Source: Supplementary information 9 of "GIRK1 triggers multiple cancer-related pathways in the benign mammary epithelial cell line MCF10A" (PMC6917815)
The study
The authors stably overexpress GIRK1 in benign human MCF10A and malignant MCF7 mammary epithelial cells, and compare the behaviour of these lines with wild-type cells and with control cells expressing eGFP alone.

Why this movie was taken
It is one of six example motility recordings, one each for wild type, eGFP control and GIRK1 overexpressor in both lines. The caption and frames do not say which one this is; from the look of the cells it is probably an MCF10A line, but the genotype is unsure. Single panel, grey transmitted-light view of live cells in culture, with no fluorescence shown. Coloured dots and lines appear to be tracking overlays for selected cells; the colours are taken to distinguish tracks, not to report a marker. No wound is made in this assay. Methods: 3 images per hour for 3 days; the file repeats frames (about 217 distinct images). No printed clock or scale bar.

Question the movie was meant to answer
How do individual cells move over three days in culture, how far and how fast, and does this differ when they are free or touching neighbours?

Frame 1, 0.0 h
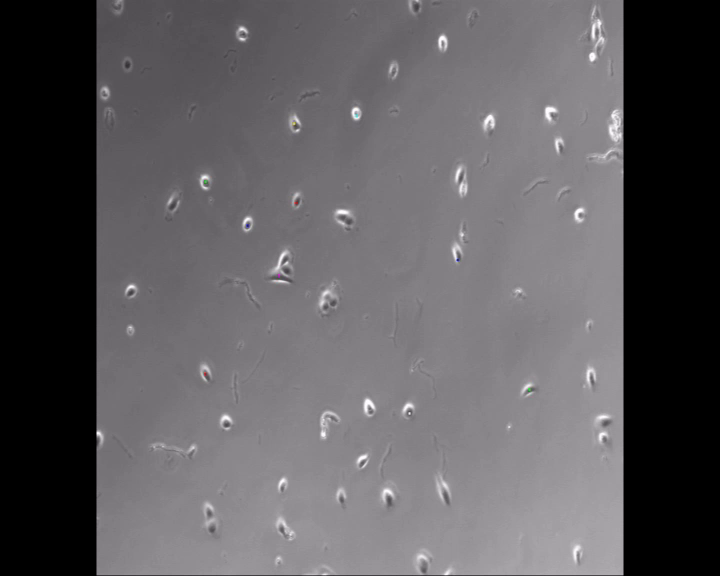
These are mammary epithelial cells, probably MCF10A, plated sparsely so that each can crawl alone or join neighbours. A crawling cell pushes out an actin-driven lamellipodium, grips the substrate through integrin adhesions and pulls its rear in with myosin; when two cells meet, cadherin junctions can hold them together and redirect or slow that cycle. GIRK1 is a subunit of G-protein-gated inward-rectifier potassium channels, opened by Gβγ. In general, potassium flux sets membrane voltage, which can influence calcium entry, cell volume and hence motility. The experiment asks whether extra GIRK1 changes how far and how fast cells move, though this recording's genotype is not known.

At the start most cells are isolated, with several cell diameters of bare substrate between them. They are small, rounded to short-spindle, and many have bright phase halos, so they are still thick and only partly spread. Few show a broad lamellipodium, so most have no obvious front yet. Some already touch: there are several pairs and a trio in which the basal cell is stretched wide between two pointed ends, suggesting firm adhesion and tension. Thin wavy strands on the substrate may be residue left by cells, but one frame cannot settle that. The tracked cells include both free and touching ones; speed cannot be judged yet.

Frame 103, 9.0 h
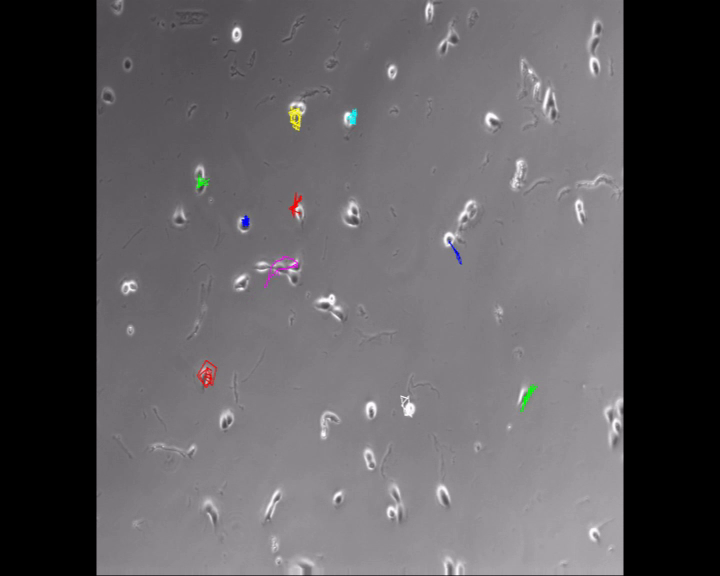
Free cells are motile but hardly migrating. Most tracked single cells fold back over their own path, so after 9 hours each track still spans only about half to one and a half cell lengths. Two shuttle along a nearly straight line, as if protrusion alternates between opposite ends; others loop. They remain compact with bright halos, so probably no lamellipodium lasts long enough to fix a front.

The touching cells behave differently. The trio compacts, shifts sideways and back, and its members exchange positions; one rounds up at about 8.3 h, four cells follow, and by 8.7 h one stands apart, so its contacts are already breakable. The tracked cell here covers a wider loop than the free cells, so contact has not stopped movement; cadherin junctions probably hold for a time while neighbours pull on one another. This is still too few cells to compare speeds.

Division explains some of the tight doublets. One tracked cell is rounded and bright at 8.3 h and is two cells by 8.7 h, another is already a doublet by 6.9 h, and a third is rounded at 9.0 h, probably in mitosis. Strands far from cells have not moved, but the one beside the trio is pulled out of place by 8.7 h, so residue can be dragged.

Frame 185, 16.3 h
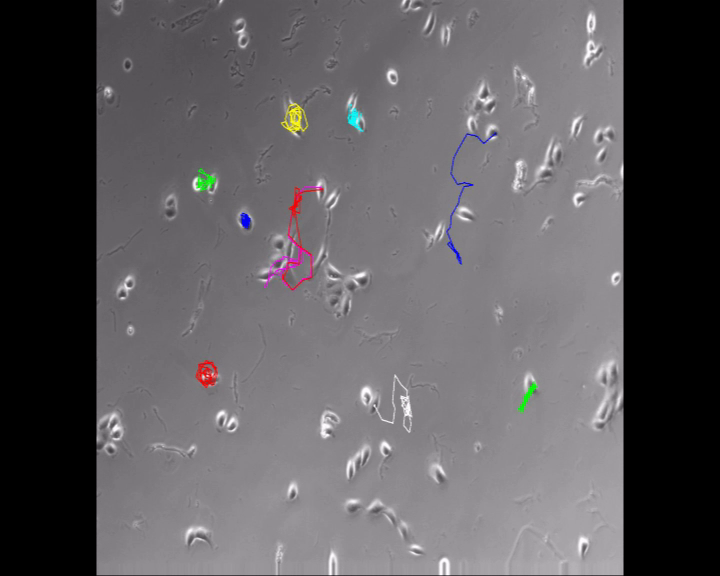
Several cells break out of their small territories, and they do so as they meet other cells. The isolated cell above the trio reaches that cluster by about 11 h and loops inside it. From about 14.4 h its track and that of the trio's tracked cell both sit on one cell, so one identity was lost in the cluster; this twice-tracked cell leaves and climbs alone back to the isolated cell's old patch by 15.6 h. The straight-line shuttler beside a pair joins its neighbours by 12.7 h and moves many cell lengths into another cluster. A third, long confined, has reached a neighbour by 16.3 h. Contact therefore accompanies faster, wider movement, though these tracks cannot prove it is the cause.

Contact alone is not enough: tight doublets remain in place, one tracing repeated coils as if its partners circle each other. One lone cell still shuttles along its original line. In other epithelial cells, isolated cells reverse within ground they have already covered because they lay down long-lived fibronectin and laminin footprints (PMC8257581). That could be the confinement here, with merging probably opening neighbours' matrix to them.

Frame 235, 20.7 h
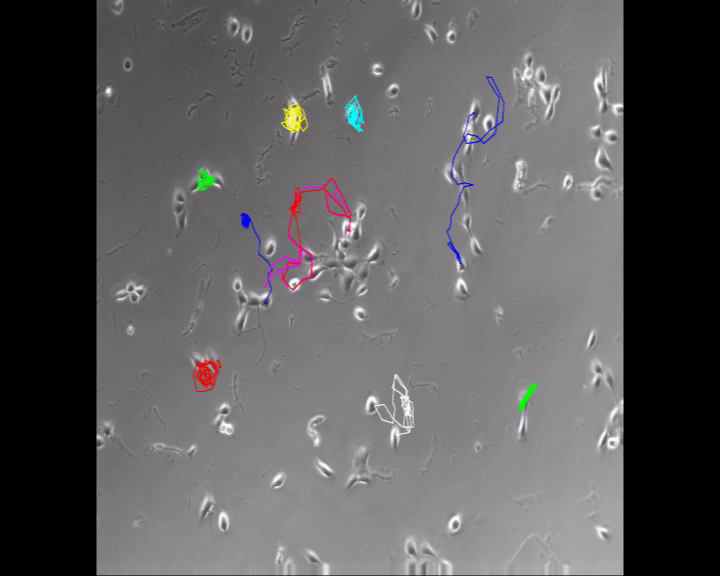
In one clear case contact comes before release. One tracked cell held its small patch for over 17 h; between 17.2 and 17.6 h a stretched neighbour from the central cluster reached it, by 17.9 h it was leaving, and it then joined that group and followed cells into a branched chain below. Tension through cadherin junctions or access to the neighbours' matrix could each explain this.

Release is not one-way. The tracked cell that had met a neighbour by 16.3 h returns to its old shuttling strip, and the long-distance traveller turns back along its route. Meanwhile untracked cells spread down that traveller's earlier path to its old territory, strengthening the idea that cells follow deposited matrix, though mutual guidance is possible. The twice-tracked cell, alone for part of this interval, meets other cells and by 20.4 h touches the central cluster again.

Tight doublets still coil in place. Elsewhere, the two cells of an isolated pair round up and divide within about an hour of each other, giving three cells by 19.5 h and four by 20.4 h, probably sisters with similar cycle timing.

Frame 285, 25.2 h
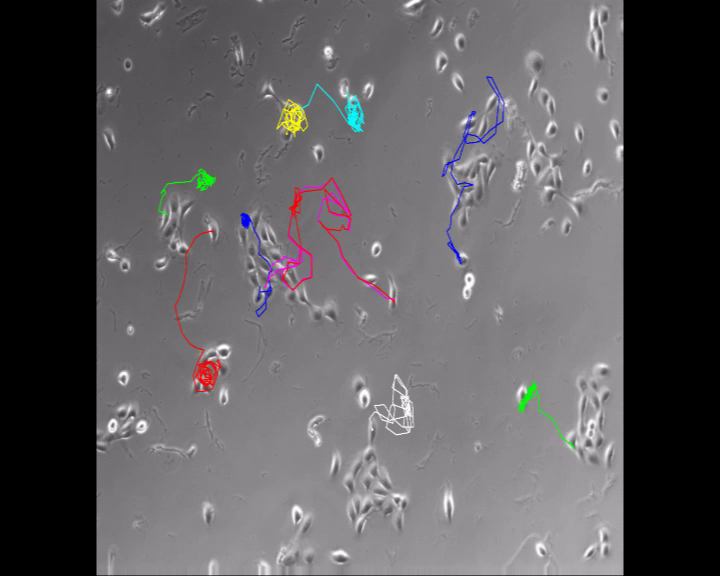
Confinement is now failing across the field, often as other cells arrive, though arrival does not always come first. The coiling doublet at the lower left stretches end to end at 21.1 h, when a cell from the central chain is still one or two cell lengths away. It has split by 21.3 h, as the newcomer touches the partner; the tracked cell, untouched by it, goes the other way and runs many cell lengths upward. Loss of hold on the partner, or repulsion among the others, is therefore as likely as pulling. The upper-left cell departs with neighbours around 22.3 to 23.0 h. The straight-line shuttler leaves by 23.6 h and joins a group arriving at the field edge by 25.2 h.

Cohesion is reversible. Between 21.5 and 22.3 h the central branched chain breaks, stranding compact single cells while the remainder gathers beside it. The twice-tracked cell loses its last stretched neighbour there and, alone from about 23.6 h, runs through that stranded row, so a lone cell can also travel far. Elsewhere the long corridor chain contracts into a broad cluster, probably through myosin tension across cadherin junctions.

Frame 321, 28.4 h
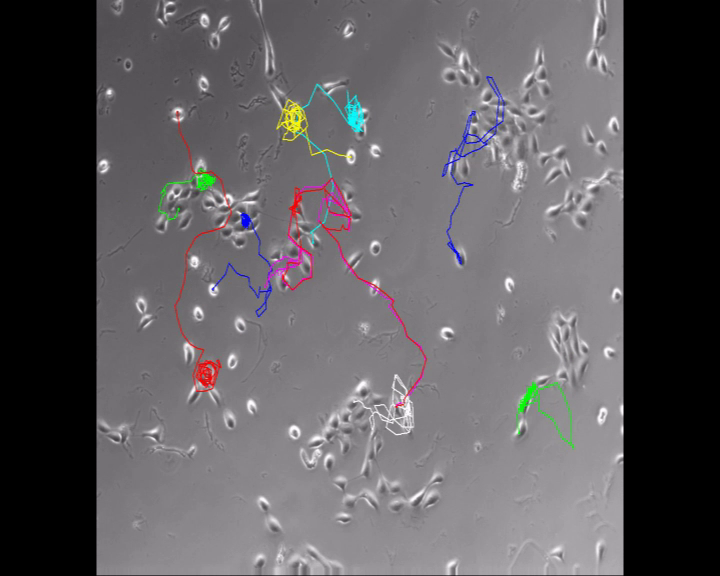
Groups are now exchanging and shedding cells, so contact looks transient. The former lower-left coiler runs through the upper-left group and emerges as a lone, phase-bright cell by 28.4 h. A tracked cell from the central cluster also leaves, sitting bright and alone. Thin arcs of stretched cells bridge that cluster to the lower-left doublet at 26.8 h and are gone by 27.3 h; tension probably outpaced cadherin adhesion. Elsewhere junctions form: the central and upper-left clusters merge, and the right-hand traveller stays with its group as this moves back up.

Without neighbours, cells do opposite things. The straight-line shuttler is back on its old strip by about 26.8 h. The twice-tracked cell instead keeps running alone, about nine cell lengths in the four hours to 27.3 h, when it reaches the coiling territory of the long-confined cell beside the lower group. Loss of contact may therefore either restore confinement or free a cell to persist.

Of the two top-centre cells, one had already crossed to the other's coiling patch; it leaves by 26.8 h into the twice-tracked cell's former loop, and the other follows about an hour later. No large group is evident beforehand, so release does not need one.

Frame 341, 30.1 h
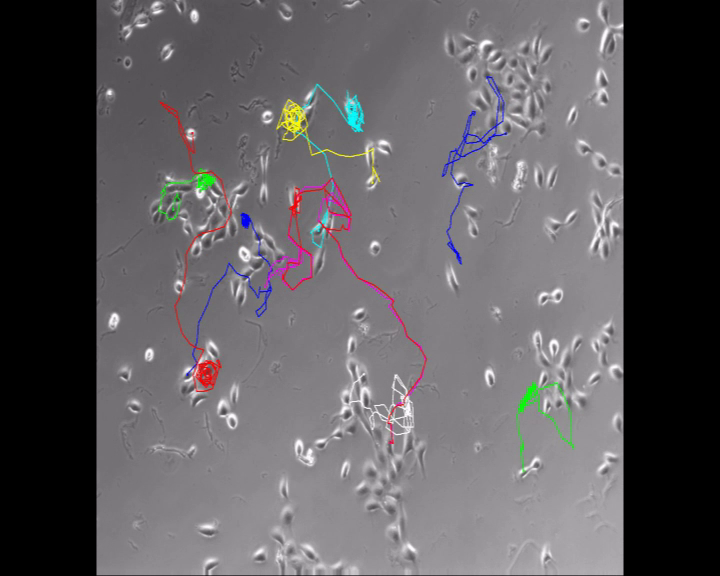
Free cells again show that contact is not required for long runs. The cell shed by the central cluster crosses many cell lengths alone, in under an hour, to the coiler's old territory by about 29.3 h, then barely advances. It travels through the region where stretched cells had bridged these places, so matrix left there probably guided it, although soluble cues are not excluded. The former coiler, also alone, goes out, stops and returns almost along its own path by 29.9 h, as expected if a lone cell reads its own deposit.

The cell that entered the twice-tracked cell's former loop now circles inside it, again favouring substrate memory. Meanwhile the twice-tracked cell has joined the lower group and moves down with it, ending its solo run, while that group narrows from a loose cluster into a column, probably as protrusion at its end and cadherin-borne tension align the cells. The upper-left cluster opens around bare substrate but keeps chains of contact.

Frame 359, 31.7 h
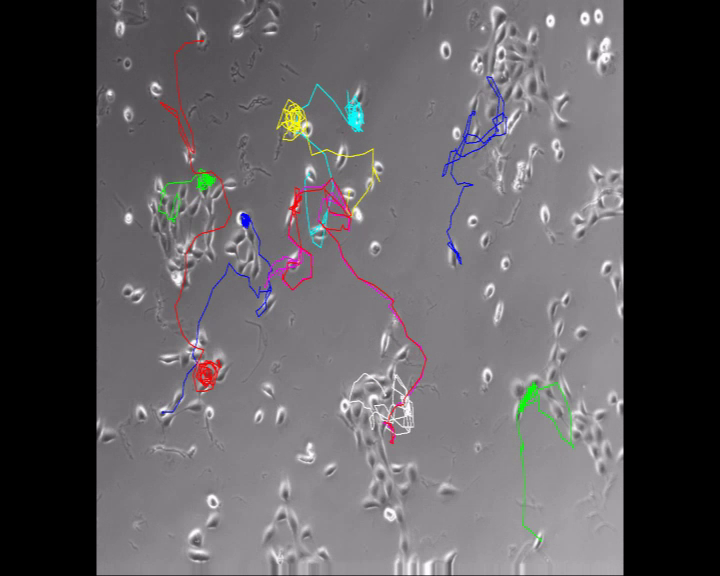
Deposited substrate cues now look like a shared path system. A lone, phase-bright, untracked cell below the upper-left cluster crawls down the former coiler's exit route in the opposite direction, reaching the coiler's old territory by about 31.5 h. A second follows the route of the cell shed from the central cluster and arrives there by 31.7 h. Two cells retracing separate curved routes without touching probably sense matrix left behind, although a shared soluble cue remains possible.

Such memory does not bind a cell for good. The former coiler leaves its retraced strip and runs alone to cells near the upper edge. The straight-line shuttler parts from a stretched partner between 30.4 and 30.9 h, then runs down beside other cells.

The upper-left and central clusters join by 30.9 h and separate by 31.2 h; the upper-left cells then lie in long, roughly parallel strands, consistent with traction pulling against weak cadherin junctions. The twice-tracked cell barely moves, still inside the lower group.

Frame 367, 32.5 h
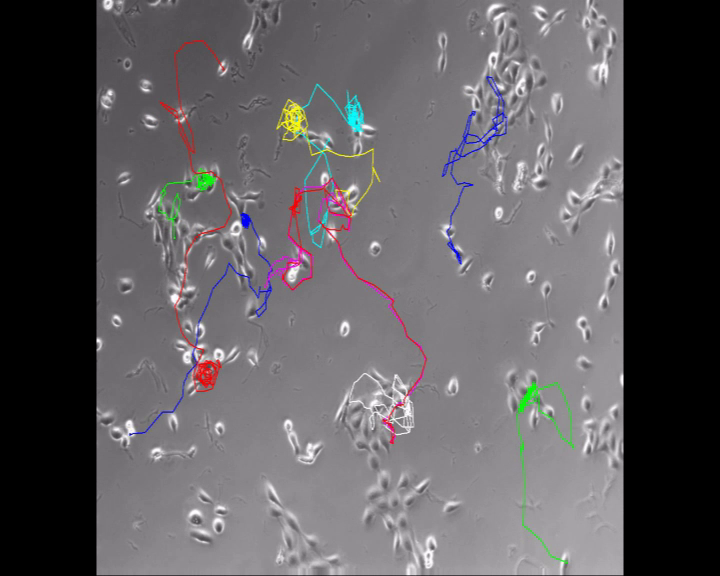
Junctions in the groups keep making and breaking. The upper-left and central clusters, parted since 31.2 h, are bridged again by 32.1 h by a few broad, branched cells. By 32.5 h the link has thinned to an arc of elongated cells around bare substrate, as expected if traction loads cadherin contacts faster than they mature. On the right, the chain above the shuttler's old strip breaks up after 32.2 h, while the lower column loosens, its cells spreading apart as the twice-tracked cell again barely moves.

Substrate memory gains support. An untracked cell apparently climbs the strip the former coiler retraced, and a tracked top-centre cell turns back up its own outbound route, meeting a stretched neighbour near the other's old territory. Other cells ignore their old tracks: the former coiler curves away near the upper edge, the cell shed by the central cluster continues toward the field edge, and the shuttler turns outward. Deposited matrix probably biases direction rather than dictating it.

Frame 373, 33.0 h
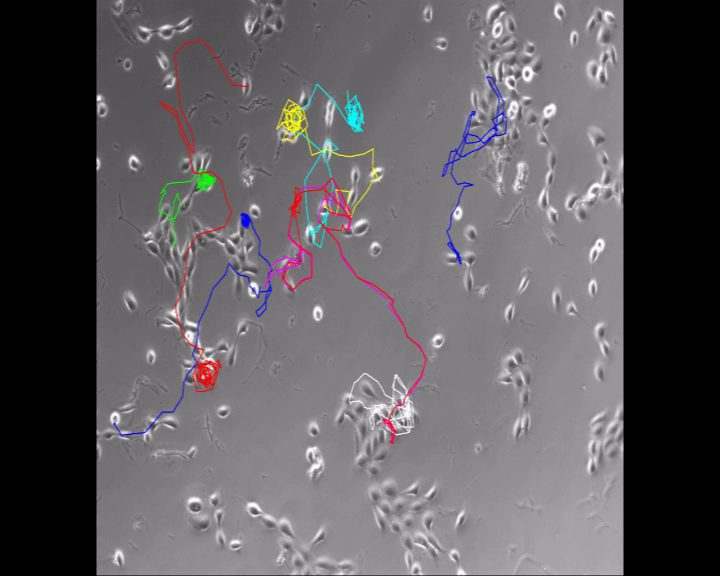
Cells are extending along chains and pulling within groups over minutes. The central and upper-left groups stay linked by their arc, while elongated cells line up down the former coiler's exit route toward its old territory by 33.0 h. Their alignment probably combines the suggested matrix track with end-to-end traction through cadherin contacts. A second, thinner bridge stretches out beneath the upper-left cell's old patch at 32.8 h and is gone at the next image, another weak link. Beside the lower group, two or three cells hold on to a curl of granular residue that has lain there since the start. They stretch away from it and fold it into a new shape by 33.0 h, direct evidence of the traction that crawling cells exert.

The cell shed by the central cluster reaches stretched cells at the field edge and turns upward. The climbing top-centre cell reverses after a short loop, lying end to end with an elongated neighbour. The twice-tracked cell stays put. The shuttler's track ends after it reaches the lower edge; it has probably left the field, so its excursion is cut short by the view, not by arrest.

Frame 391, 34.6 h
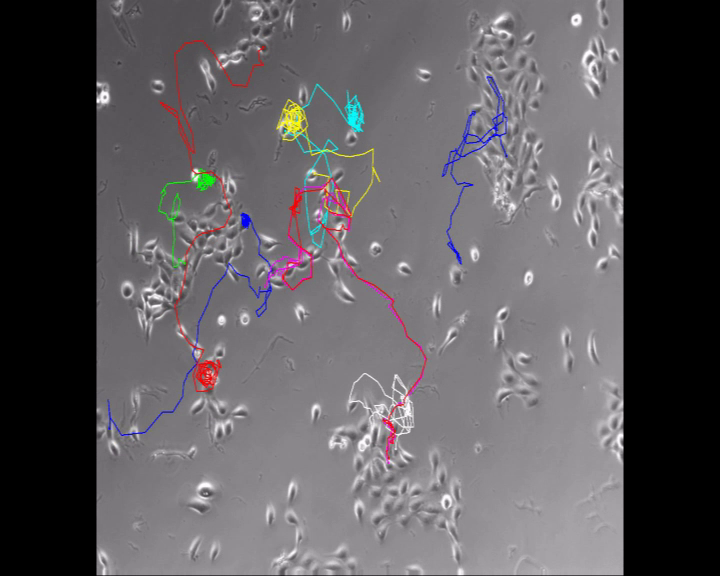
The epithelial groups are filling in from chains toward flatter sheets. The thin arc joining the upper-left and central groups gains cells from 34.0 h and by 34.6 h is a broad, many-celled bridge, so this link is surviving longer than the previous ones, probably because many cadherin contacts now share the load. Its cells also creep up to the upper-left cell's old patch, while the column along the former coiler's route thins and a few cells continue past that territory.

On the right, the loose group becomes a nearly continuous band pushing downward, with weaker halos, as expected if cells flatten. Its tracked cell turns down with it. The twice-tracked cell, nearly static since about 30 h, descends again as its group vacates its old territory and joins the group below. The former coiler meets a chain arriving from the upper edge.

A residue clump ahead of the right band shifts and a strand below the central cluster changes shape, so the advancing cells probably drag loose material with them.

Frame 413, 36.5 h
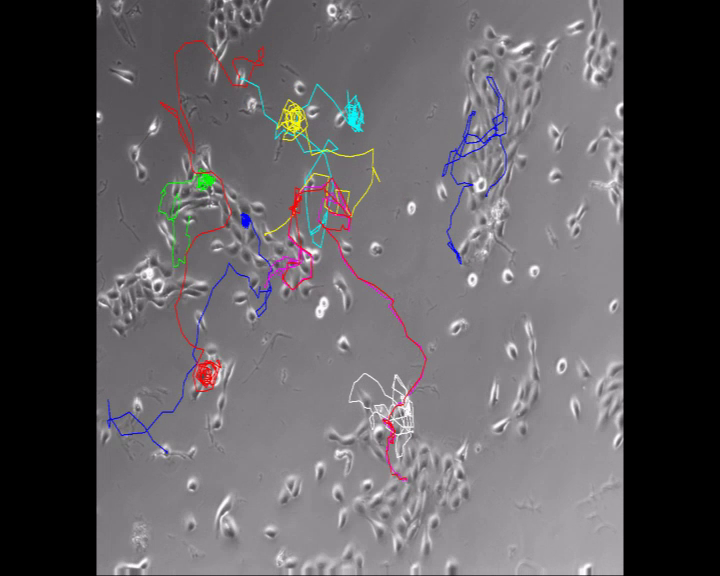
The broad epithelial bridge survives, but the lower part of the upper-left group tears away from it. Their connecting strand thins by 35.6 h and a gap is open by 35.9 h. The lower cells draw together and shift outward, while the bridge becomes an arch from the upper-left cell's old patch to the central cluster. Opposing traction probably overloaded the few cadherin contacts at the neck, while the better-connected arch held. The upper-left tracked cell climbs back toward the arch.

The top-centre cells part again: one joins the arch's flank, while the other passes through its former neighbour's old patch and continues to the former coiler, which has looped back. That route again fits shared matrix cues, though attraction between cells is possible. The cell at the field edge reverses, crosses its own trail and heads elsewhere, so that trail does not confine it.

The right band and lower group, with the twice-tracked cell inside it, keep advancing downward. Below the central cluster, a rounded cell at 36.2 h becomes a bright doublet by 36.5 h, probably dividing.

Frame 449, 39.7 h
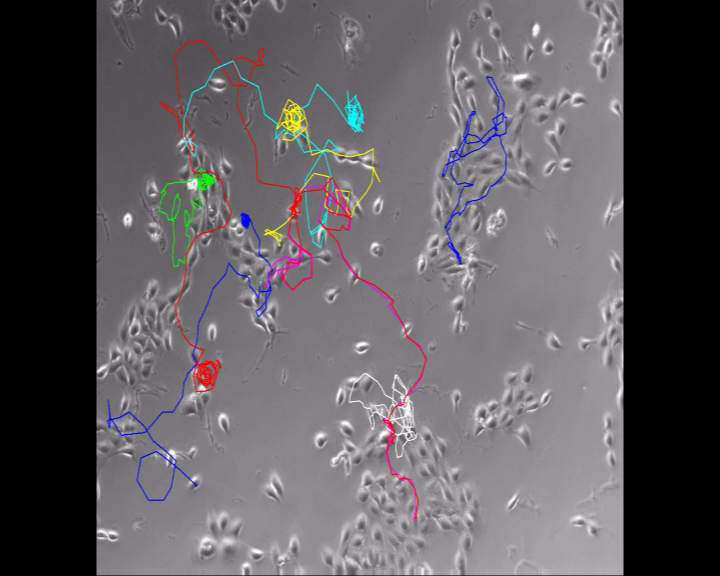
Junctions lost at the torn neck form again. The upper-left group draws into a clump by 38.1 h, then stretches lengthwise, and by 39.2 to 39.7 h elongated cells reconnect it with the detached lower group, along the former coiler's exit route. The arch toward the central cluster thins meanwhile, so even that better-connected bridge is temporary; traction probably redistributes cells between links. On the right, a slender chain shortens into a broad cluster, consistent with myosin contraction.

Lone cells again favour old routes. The top-centre cell that met the former coiler runs beside the latter's earlier path in reverse, reaching the upper-left group's edge. The former coiler crosses open substrate to the twice-tracked cell's old territory by 39.2 h. The right band's tracked cell heads back to its starting strip. Shared matrix probably guides them. The cell shed by the central cluster instead makes a wide closed loop, then leaves. The twice-tracked cell still descends with the lower group.

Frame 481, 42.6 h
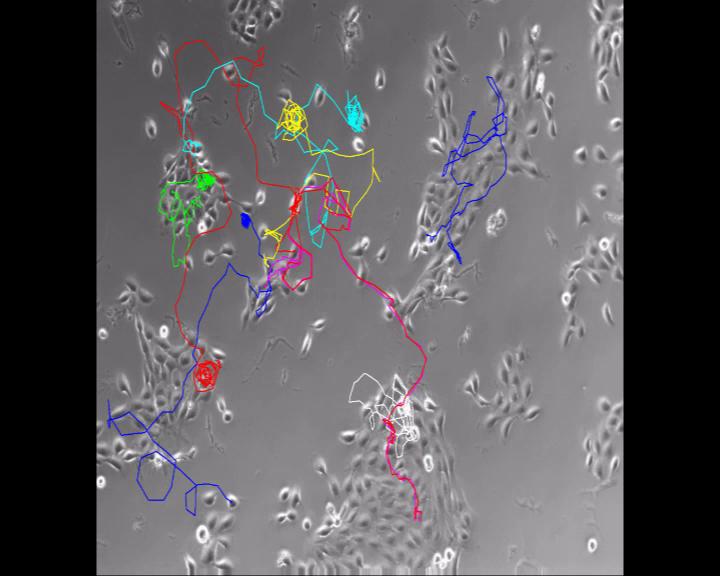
The upper-left group cuts itself off from both neighbours, so the junctions re-formed last interval were also short-lived. Its link to the detached lower group thins to a single file of very elongated cells by 41.1 h, and its bridge to the central cluster narrows by 41.6 h. Both are broken by 42.1 h, and the group compacts, as expected if contractile pull concentrates on the few cadherin contacts left in a narrow neck. The detached cells spread into the coiler's old territory.

The bottom group is becoming a sheet of flat, closely packed cells with weak halos. The twice-tracked cell, now inside it, stops descending and turns back slightly, probably because crowding leaves little free edge.

The right band sends an oblique arm onto the twice-tracked cell's old descent route by 42.1 h, again fitting shared matrix cues. A top-centre cell joins the central cluster by about 41.1 h and the former coiler reaches it later. The cell shed from that cluster still wanders alone, pausing for a small loop.

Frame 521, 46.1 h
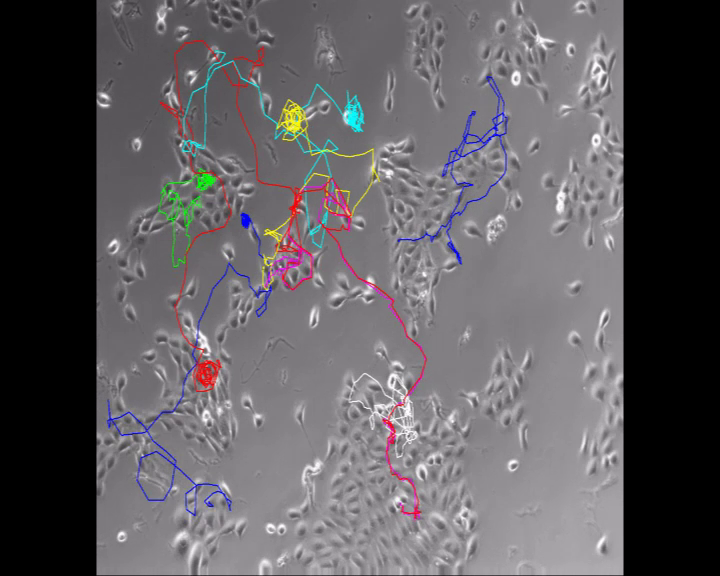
The right band changes from stretched, parallel cells into a flat epithelial sheet. Its oblique arm leaves the twice-tracked cell's old descent route by about 44.3 h, when several cells in the band are rounded and bright. They are probably dividing, though brief detachment could look the same. From 45.0 h the cells lie broad and packed, with weak halos, and the sheet widens toward the centre, its tracked cell moving that way too. More cells, released end-to-end tension and maturing cadherin contacts could together favour spreading over chain formation.

The bottom sheet also broadens, while the twice-tracked cell moves only a short way sideways, consistent with crowding. The upper-left group, compact after its breakaway, loosens into a curved arch by 46.1 h.

Lone cells remain faster. The top-centre cell leaves that group by 44.3 h, runs back beside its earlier route by 45.0 h, then slows, again fitting shared matrix cues. The cell shed from the central cluster turns back in a tight loop beside a small group.

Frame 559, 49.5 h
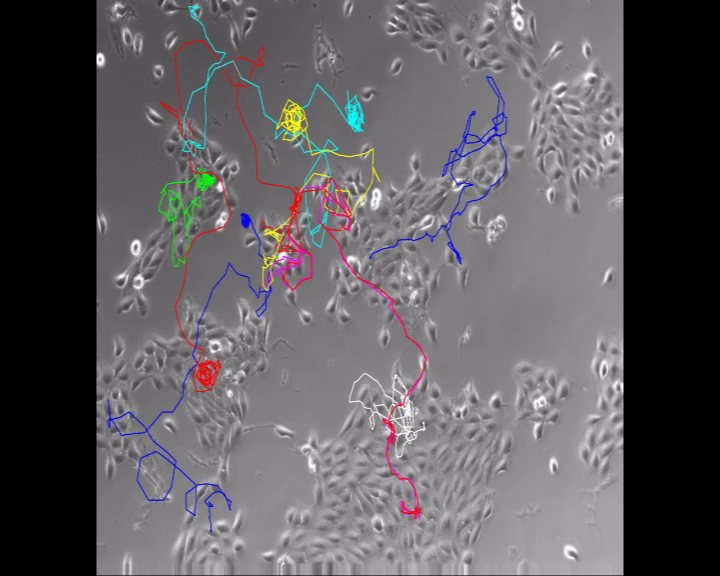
Scattered epithelial cells are condensing into sheets, and the sheets are advancing as units. The right sheet sweeps toward the central cluster, its tracked cell moving steadily in the same direction at about half a cell length per hour. By 48.9 to 49.5 h its front has taken in most of the loose cells ahead of it and touches the cluster. Front cells probably crawl by lamellipodia while cadherin junctions carry followers along. Bare substrate at that side could bias the direction, and the old cell routes there could also guide it. A rounded cell at the front becomes a bright doublet by 49.5 h, probably dividing, so proliferation may add cells as the sheet moves.

At the far right, separate cells gather by 47.8 h and then pack into a broad patch. The detached lower-left group also flattens from 48.3 h.

The twice-tracked cell barely moves inside the bottom sheet, supporting confinement by crowding. The top-centre cell runs to cells at the upper edge by about 47.8 h and then nearly stops. The cell shed from the central cluster reaches a small group by 49.5 h.

